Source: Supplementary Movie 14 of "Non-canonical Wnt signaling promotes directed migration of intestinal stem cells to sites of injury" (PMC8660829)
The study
The authors film intestinal stem cells (ISCs) in living, dissected midguts of adult female Drosophila, after gut infection or a local laser wound, and test which signalling components affect what the cells do.

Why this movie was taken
It is one of two laser-wound movies in which a Wnt pathway component is knocked down in ISCs by RNAi. From the order in the text this one should be Dsh (Dishevelled) RNAi and the next Otk RNAi, but the full caption was not available. ISCs express a cytoplasmic fluorescent protein (GFP/eYFP), shown in white on black. Single panel, two-photon microscopy, posterior midgut (R4 region). Frames are 10 min apart, 17 frames; printed clock (h:min:s) from 00:00:00 to 02:40:00. The wound is about 30 µm wide; in the matching control movie it was made 30 s before the second frame, probably the same here. No scale bar; the control movie's field is 137 µm wide, probably similar here.

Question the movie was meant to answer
How do the shape and position of the labelled cells behave over time around a laser wound when this component is depleted in them?

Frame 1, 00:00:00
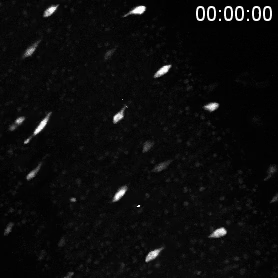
The labelled cells are intestinal stem cells, scattered singly through the posterior midgut epithelium. From other work, they sit basally, against the basement membrane and visceral muscle, wedged between the large absorptive enterocytes, which are unlabelled here and fill the dark spaces. Stem cells replace lost gut cells by dividing, giving enteroblasts that become enterocytes or enteroendocrine precursors. Damaged enterocytes signal to them to speed this up. The experiment asks whether stem cells also change shape and move around a local wound when a Wnt component, probably Dishevelled, is depleted. Dishevelled relays Frizzled signals to both β-catenin-dependent transcription and non-canonical routes that control the actin cytoskeleton, so its loss could impair either.

At this point, probably before the laser cut, the epithelium shows no obvious wound. Most stem cells are compact spindles or teardrops, roughly 10 µm long if the field matches the control, and they share one oblique axis, perhaps set by the underlying muscle. Several already extend a short tapered process, and one is drawn out at both ends with a swollen tip, so depletion has not abolished protrusions. Two touching bodies may be recent sisters. Differences in brightness probably reflect depth or expression level. One frame cannot show whether any cell is moving.

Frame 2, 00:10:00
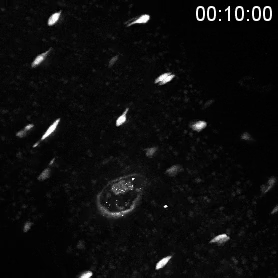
The laser has killed or disrupted a patch of epithelium, leaving an oval wound about 20 to 25 µm across if the field matches the control. Its glowing rim and speckled interior are probably autofluorescence from heat-damaged tissue rather than labelled stem cells. The spindle-shaped stem cell formerly at this site is no longer recognisable. It was probably ablated, and the grainy material inside could include its remains.

If the cut came only about 30 seconds earlier, this is essentially a starting point: damage signals may be spreading, but directed migration has had little time to begin. Surviving stem cells keep their compact or spindle forms. One upper cell's process now looks forked and another body shows a dark cleft, which may be small protrusive changes or a focus difference. Groups of neighbours have shifted together, and some cells close to the wound moved away from it, so muscle contraction, tissue recoil or drift explains this better than stem cells crawling toward the wound.

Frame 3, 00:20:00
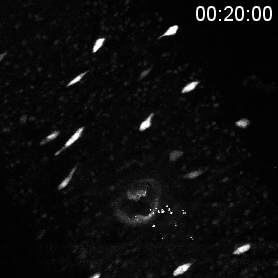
The wounded epithelium is carried sideways during this interval, but its stem cells show no clear advance on the injury. The wound and nearby cells travel together by about 8 to 13 µm if the field matches the control. More distant upper cells move further but in a similar direction, so contraction or relaxation of the visceral muscle, or drift, has probably shifted and sheared the tissue. Relative to the wound, the nearest stem cells barely change distance.

Shape changes are modest. A cell beside the wound now appears as one continuous spindle, its process still pointing away, and another nearby tapers at both ends, which could be slight extension or better focus. The earlier forked process and dark cleft are gone, and were probably distortions from tissue motion during scanning. The wound has not shrunk, although its rim has dimmed, consistent with fading autofluorescence. Ten minutes without directed movement cannot yet be attributed to the knockdown.

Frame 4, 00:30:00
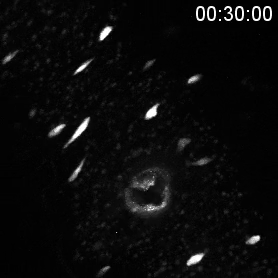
About 30 minutes after the first frame, the stem cells still show no advance on the wound. Wound and surrounding cells are again carried together, by roughly 4 to 8 µm if the field matches the control, and the nearest cells keep their distance from the wound to within about a micrometre. Muscle tone or drift still explains this best. Two outlying cells have vanished and a neighbour has dimmed, most likely because that side of the gut tilted out of focus.

Shape changes are small. The cell above the wound has a shorter, broader process and a fuller body, probably partial retraction. Two dim cells beside the wound now taper faintly toward it, the first hint of wound-facing protrusion, but a focus change could produce this.

The wound has not shrunk. Its rim has brightened again, so the earlier dimming was probably focus rather than fading autofluorescence. Whether depletion blocks or merely delays a response remains open.

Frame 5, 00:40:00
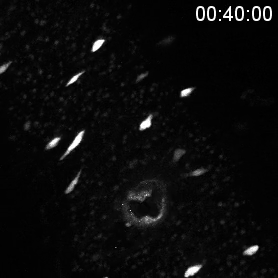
Forty minutes into the recording, the stem cells are still holding position around the injury rather than migrating into it. The wound and cells are carried the same way by about 5 to 7 µm if the field matches the control, with upper cells also shearing slightly sideways, as expected if muscle or drift moves the tissue. Relative to the wound, the nearest cells change distance by less than about half a micrometre.

The two dim cells beside the wound keep their faint wound-facing tapers. This makes a real protrusion or pre-existing polarity a little more likely than a focus artefact, but the tapers do not clearly lengthen and the bodies do not follow. An upper spindle now has a fuller middle with thinner ends, a small remodelling without a wound-directed bias.

An outlying cell is becoming visible again, supporting focus change rather than death. The wound's outline has not closed. Its lower rim bulges inward, probably damaged tissue or debris shifting, since no labelled stem cell has entered.

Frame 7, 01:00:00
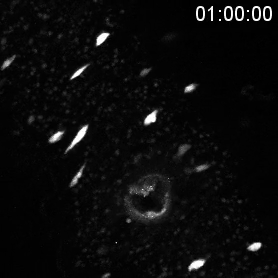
The stem cells keep their stations around the wound at one hour, with no net advance toward it. The tissue is almost still from 40 to 50 minutes, then shifts by about 3 µm over the next ten, carrying wound and cells together, again probably through muscle or drift. Even during the quiet period, when crawling should have been easiest to detect, the nearest stem cells do not close on the wound; their distances stay within about a micrometre, and they ride with the faint granules of the epithelium around them.

Protrusive remodelling is small. The two dim cells keep faint wound-facing extensions. One taper leads to a weak patch that was just detectable earlier and is now somewhat brighter. This could be a process tip coming into focus or a separate faint object, but its body has not followed. The long spindle barely changes, so the cells maintain elongated shapes without converting them into directed movement.

The wound stays roughly 22 µm across. Its inward bulge persists, so the damaged rim is neither closing nor clearing. Without the control, this stillness cannot be assigned to the knockdown.

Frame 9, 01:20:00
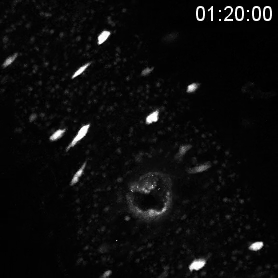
The two dim stem cells nearest the wound have begun to move toward it on their own, while the rest of the population rides with the tissue. At one hour one of them tapered toward a separate faint patch. By 1:10 the gap holds a thin process, and by 1:20 the cell is one continuous spindle about 11 µm long. The patch was therefore probably the process tip, with cytoplasm since spreading into it. The tip itself has not advanced, but the bulk of the cell has moved into its own process: if the field matches the control, its centre sits about 1.5 µm nearer the wound, measured against the faint granules of the epithelium around it. That is a small step, and focus could contribute.

The other dim cell narrows, keeps its wound-facing taper and shifts about 0.8 µm the same way. The remaining bright cells stay within about half a micrometre of their surroundings along the line to the wound, so tissue motion alone does not explain the pair. The cell above the wound becomes more compact and lobed as its point shortens, without wound-directed extension.

The wound remains open at roughly the same width. The response so far is local, limited to its nearest labelled neighbours.

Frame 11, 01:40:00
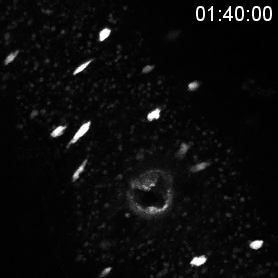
The two dim stem cells beside the wound keep edging toward it through 1:40, while the others remain at their posts. The wound and most cells shift together by about 1 to 2 µm if the field matches the control, again probably through muscle or drift. Measured against the granules of the surrounding epithelium, however, each dim cell gains a further 0.8 µm or so toward the wound, and both end a little under 1 µm closer to it.

The dim spindle advances at both ends: its trailing end draws in by about 1 µm while cytoplasm continues to fill the wound-facing process, whose tip stays put. A cell body moving up into its own process is what crawling would look like here, although a slow tilt bringing deeper parts into view remains possible. The cell above the wound briefly resolves into two lobes at 1:30, then looks continuous but notched, so this is not evidence of division, and it makes no comparable advance.

The wound stays open at similar width, with no labelled cell entering it. Depletion of the Wnt component therefore has not abolished wound-directed movement in every cell, though it remains slow and confined to the nearest two.

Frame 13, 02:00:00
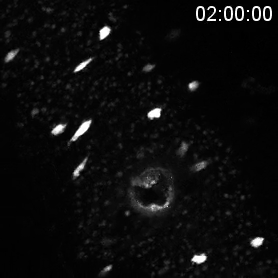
The two dim stem cells beside the wound have almost stopped advancing by two hours, and the tissue's slow shift now accounts for nearly all motion. If the field matches the control, the wound and the cells on its left shift together by about 1 µm, while cells on the opposite side move less or barely at all. The dim cells therefore end roughly 1 µm nearer, but mainly because the wound shifted toward them: against the granules around them they gain only about 0.1 to 0.3 µm. Uneven tissue deformation explains most of this interval's approach.

The dim spindle's wound-facing end shortens slightly while its trailing end also draws in, so it becomes more compact near its new position. Its process has not become a lasting leading edge, though focus may contribute. The cell above the wound becomes more compact and its notch partly fills, showing minor remodelling without division.

The wound is still about 21 µm wide, and its speckled material rearranges slightly without a labelled cell entering. The nearest cells have made a short approach without sustained recruitment; the cause still needs the control.

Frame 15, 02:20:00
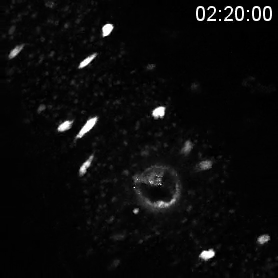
The stem cells are still not moving into the wound. Between 2:10 and 2:20 the tissue lurches after a quiet ten minutes, carrying the wound and the spindles on its left by about the same 3 µm if the field matches the control. Visceral muscle or drift remains the likeliest cause. Several outlying cells fade together, which fits the curved gut wall tilting out of focus better than simultaneous death. A small spot beside the wound's lower left rim roughly doubles in brightness in the same step, so the tilt may have brought it into focus; whether it is debris or a piece of a cell is unclear.

The two dim cells and the cell above the wound lag behind it, leaving each about 1 to 1.5 µm nearer. Little of this is their own travel, since they hardly shift against the granules around them. The dim spindle is now shorter and rounder, its process shortened and its trailing end drawn in, although tilt could contribute. The cell above the wound is notched again without separating, so it shows shape fluctuation, not division.

The wound remains about 22 µm wide. The absence of cells inside does not by itself show impaired migration: in the study's wounded control movie, no labelled body has entered by this time either.

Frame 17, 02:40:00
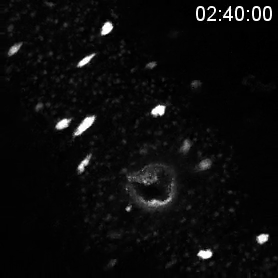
The stem cells finish the recording outside the wound, and the damaged patch now moves more than they do. Mostly in the last ten minutes, the wound slides about 2.5 µm toward the spindles on its left, if the field matches the control, while nearby stem cells and the granules around them shift only about 0.5 to 1.5 µm. The two dim cells end roughly 0.7 to 1.4 µm farther from it, cancelling half or more of their latest approach, while their positions against the surrounding granules change by less than half a micrometre. The left spindles' gain of 1 µm or less is equally passive, since they show no wound-facing extension.

The long spindle's tail shortens slightly as its body broadens, and the cell above the wound stays notched but undivided. Outlying cells brighten again in part, which favours a focus change over death.

The wound remains open, about 23 µm wide, with no labelled cell inside. The two nearest cells retain the short approach made between about 1:00 and 2:00, but no cell has grown a long necked process. Several cells in the study's wounded control movie do grow them. That contrast fits this Wnt component, probably Dishevelled, supporting the protrusive response, although one movie of each cannot establish it.

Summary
Intestinal stem cells sit basally among absorptive enterocytes (PMC9545526) and, in other work, respond to damage signals by dividing. Here they carry a Wnt-component knockdown, probably Dishevelled. At 0:00 they are mostly compact spindles or teardrops, several with tapered processes. By 0:10 a laser wound has opened where one spindle lay; that cell was probably ablated. Most surviving cells then ride with the tissue, moved by muscle or drift. The exceptions are two dim cells beside the wound. They show faint wound-facing processes from 0:30, and between about 1:00 and 2:00 both bodies shift about 2 µm toward the wound against the granules of the epithelium around them, then nearly stop. One fills its process by 1:20 and is short and round by 2:20. No labelled cell body enters the wound, which stays open and about 20 to 25 µm wide if the field matches the control.

Compared with 0:30, the two dim cells end about 3 to 4 µm nearer the wound centre and the cell above nearly 2 µm nearer, while the two bright cells beyond its far side end about 2 to 3 µm farther. Uneven tissue deformation explains the bright cells, which stay within about 0.7 µm of their own surroundings along the line to the wound. It explains only part of the dim cells' approach, of which about 2.5 µm is their own.

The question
Most depleted stem cells stay rooted near their starting places and become shorter and rounder; the two nearest the wound make a short, slow approach that stops well outside it. The movie answers the descriptive question fairly clearly: 0:30, 1:00, 2:00 and 2:40 show the same cells in nearly the same arrangement, with only that pair displaced. Crawling is the simplest reading of the pair, but they are dim and perhaps deeper, so changing focus or shear between layers cannot be excluded.

It answers the causal question only partly. In the study's wounded control movie, cell bodies also stay out of the wound through 2:50, so failure to enter is not the telling difference. There, several cells extend long necked processes with swollen tips from about 0:40; here none newly does so. The contrast fits a need for this component in protrusion formation, but it rests on one gut of each kind and the exact knockdown is inferred. The 0:00 and 0:10 frames are poor evidence because the tissue was displaced.

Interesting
First, many stem cells, near and far from the wound, become rounder. The long left spindle shrinks from about 19 to 20 µm at 0:30 to 14 to 16 µm at 2:40 and broadens, and the bright cells beyond the wound lose their points, although one upper spindle keeps its length. The typical length-to-width ratio falls from about 2.6 to 1.7. It also falls in the wounded control, from about 2.0 to 1.7, but not in the undamaged control movie. Rounding may therefore follow wounding rather than the knockdown or failing explant health. I am fairly sure of the shortening, less of the broadening because the cells also brighten, and unsure of the cause. Unwounded knockdown guts, with three-dimensional shape measurement, would help.

Second, the cells keep a common oblique axis despite the wound. Undamaged control cells share an axis too, whereas alignment falls during the wounded control as its cells send out bent processes. Muscle or matrix may set the axis, and the depleted cells may fail to leave it. The alignment is clear; its cause is a guess. Imaging muscle and basement membrane together, or disrupting the matrix, would test it.

Third, a small spot beside the wound's lower left rim is visible by 0:40 and doubles in brightness at 2:20, when the tissue lurches. It could be debris, a cell fragment or a process tip from another depth. My confidence is low; deeper stacks with membrane and death markers would help.

